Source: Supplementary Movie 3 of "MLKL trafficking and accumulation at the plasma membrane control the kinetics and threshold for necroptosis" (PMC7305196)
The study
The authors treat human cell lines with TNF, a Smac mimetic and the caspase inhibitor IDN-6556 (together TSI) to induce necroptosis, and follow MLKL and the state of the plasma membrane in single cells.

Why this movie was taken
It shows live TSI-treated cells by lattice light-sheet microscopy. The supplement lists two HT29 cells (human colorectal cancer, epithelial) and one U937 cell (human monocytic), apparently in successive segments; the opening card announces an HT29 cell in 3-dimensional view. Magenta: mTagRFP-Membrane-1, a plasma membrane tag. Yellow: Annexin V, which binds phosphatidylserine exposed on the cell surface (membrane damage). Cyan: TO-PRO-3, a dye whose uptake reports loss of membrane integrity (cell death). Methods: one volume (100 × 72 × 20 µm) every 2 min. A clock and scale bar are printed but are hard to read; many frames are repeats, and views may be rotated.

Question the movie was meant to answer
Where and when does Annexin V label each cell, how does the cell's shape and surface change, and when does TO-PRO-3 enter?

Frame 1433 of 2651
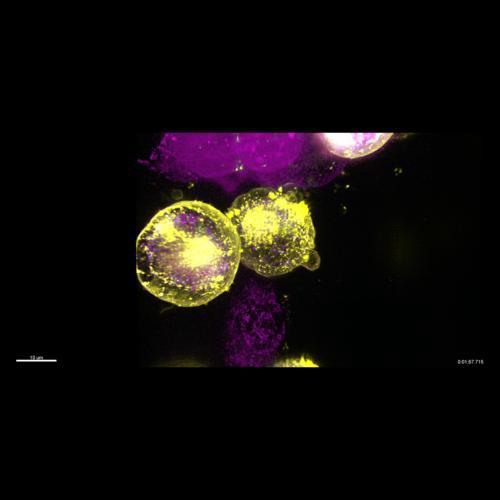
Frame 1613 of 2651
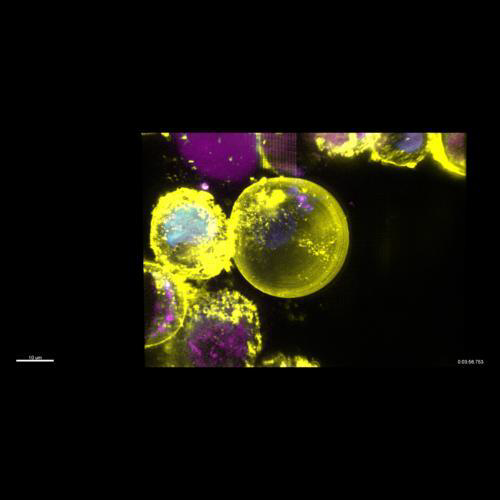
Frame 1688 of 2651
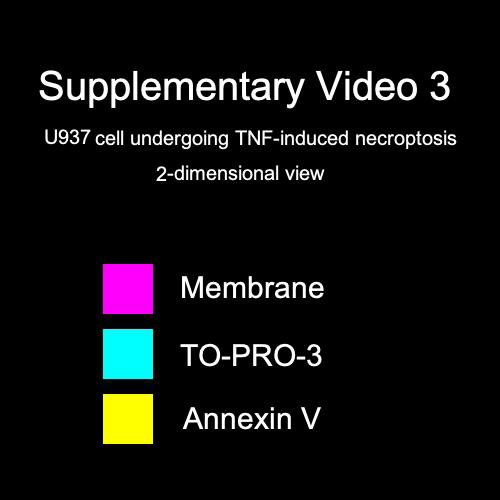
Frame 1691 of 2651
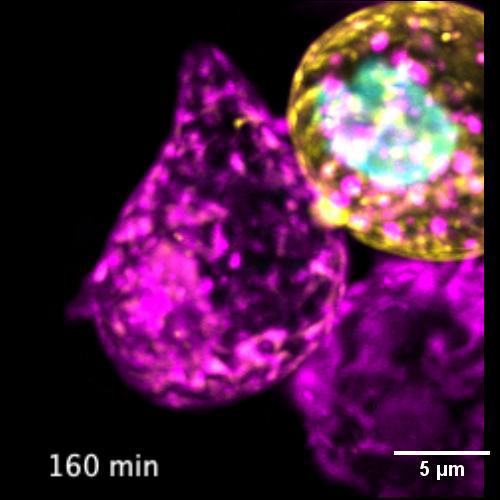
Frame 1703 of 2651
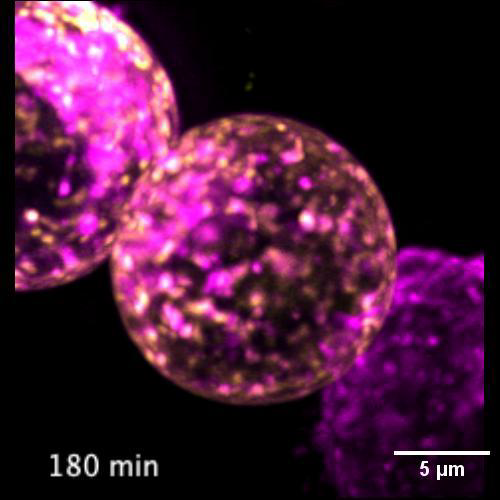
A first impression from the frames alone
A giant balloon takes up TO-PRO-3 only faintly and then stays inflated. Seen: the cell balloons to roughly 25-30 µm, becomes Annexin V-positive, gains faint nuclear TO-PRO-3 and keeps its size, while its collapsed partner is bright. Established: a small dye should keep accumulating on DNA through a persistently open hole. Inference: a faint plateau with retained inflation suggests brief or very small lesions that reseal, a state between exposure and rupture. Attenuation or the overlying Annexin V in the rendering could also make the nucleus look faint.

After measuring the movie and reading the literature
Ballooned dying cell fills slowly with dye
One dying cell in this movie swells into a 30-micrometre balloon and then takes up a DNA dye slowly, for an estimated four hours or so, without shrinking, while its neighbour fills with dye within about ten minutes and collapses.

The test that would settle the mechanism, a late second dye with raw volumes, cannot be run on this movie. What follows rests on one measured cell.

Two touching HT29 cells die differently. The left one swells, then between adjacent kept frames its nucleus fills with TO-PRO-3 and it shrinks. This is the cell of Fig. 4b, with blowout at 322-324 min. Its neighbour reaches about 30 µm by frame 1511 and stays at 30-32 µm to the end. The balloon, its faint nucleus and the contrast with the partner are real.

The first reading needs two corrections. The bright violet patch on the balloon is debris that lands from outside; the nucleus is a separate dim disc. And the dye does not plateau early: raw nuclear blue doubles from 31 to 65 between frames 1521 and 1651 while six control regions in the same cell drift slightly down. It stays far below the partner, so the reader's refuting condition is only half met.

Some measurements go the other way. Uptake slows after the first window, a saturating curve fits better than a line, and the last raw values are almost flat. The partner fades 21% over the same period, so fading could hide continued entry, but late resealing is not excluded. Onset cannot be dated to better than frames 1521-1561, so I do not claim that the leak stops the swelling. The rendering adds blue without green, so absolute faintness means little.

The best account is a slow, lasting leak without blowout, at about 60%. Seen: slow rise, constant size, abrupt partner. Untested: hole size, repair, cause.

Repetition is weak. Of three HT29 balloons picked by eye in Movie 3, all have dim nuclei, two stay round and one later creases; only one could be measured. Movie 4 is no test.

The paper stresses blowout (Figs 4, 9) but counts pore-like and non-descript deaths, and Fig. 5a shows dye-positive cells that remain round. The nearest result is in the same cell line: without SIGLEC12, necroptotic HT-29 cells form bubbles that do not rupture and largely exclude dye. Burst and sustained HMGB1 release are known in L929 cells. What remains is one example between those extremes: a modest lead, not a new mode of death.

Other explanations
1. Brief lesions that reseal (first reader). FOR: faint, size kept, deceleration, near-flat last raw points. AGAINST: a rise lasting over about 4 h is not brief, and the partner fades 21% over the same frames, so fading of the same dye would flatten a continuing uptake. Late partial resealing or repeated opening and closing is not excluded. About 15%.
2. Rendering attenuation. FOR: the nucleus adds blue but no green or red, and nuclear blue correlates with falling red after 1521 (r=-0.58), as weak unmasking would give. AGAINST: red there falls only from 64 to 58 while blue doubles, and most of the Annexin fall precedes the rise. Sole cause of the rise about 8%; contributor to faintness about 40% (separate question).
3. Hole as open as the partner's but little dye or accessible DNA (0.1 µM TO-PRO-3, dye taken by other dead cells). FOR: many stained corpses nearby. AGAINST: the partner filled within one 5-frame step. About 14%.
4. Debris mistaken for nucleus: true for the bright patch, not for the disc. About 3%.

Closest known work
Nearest: PMC12779560 (opened and read). Same HT-29 line and near-identical stimulus (TNF, SM-164, emricasan): SIGLEC12-deficient cells do not rupture, show a 'bubble' phenotype, lose ATP and stay largely negative for an impermeant DNA dye. Same: necroptotic balloon without rupture. Differs: genetic loss and dye excluded, whereas here a cell with no rupture gene reported removed admits dye slowly.
PMC6203740 (opened): L929 cells release HMGB1 in burst (7.1 min) or sustained (109 min) mode; CHMP4B knockdown abolishes the latter. Same: two leak speeds between cells. Differs: protein out, not dye in; mouse cells.
Abstracts only: PMC10657445, PMC10987646, PMC9754625 (NINJ1 in other lytic deaths), PMC10611922 (pyroptotic corpses retain organelles).
Left as new: one example of slow dye entry at constant balloon size next to a blowout cell.

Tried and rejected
Dye onset tied to the end of swelling: withdrawn, control-dependent. Two of six control regions are poor, one crossed by debris ('right', SD 24) and one over bright Annexin texture ('upleft'); reported, not hidden. 3D clock as treatment time: rejected. 2D/3D debris landmarks agree only roughly. Simple colour unmixing failed (no green gain). Scene-1 circle fits failed, nuclear tracking confounded by camera motion.

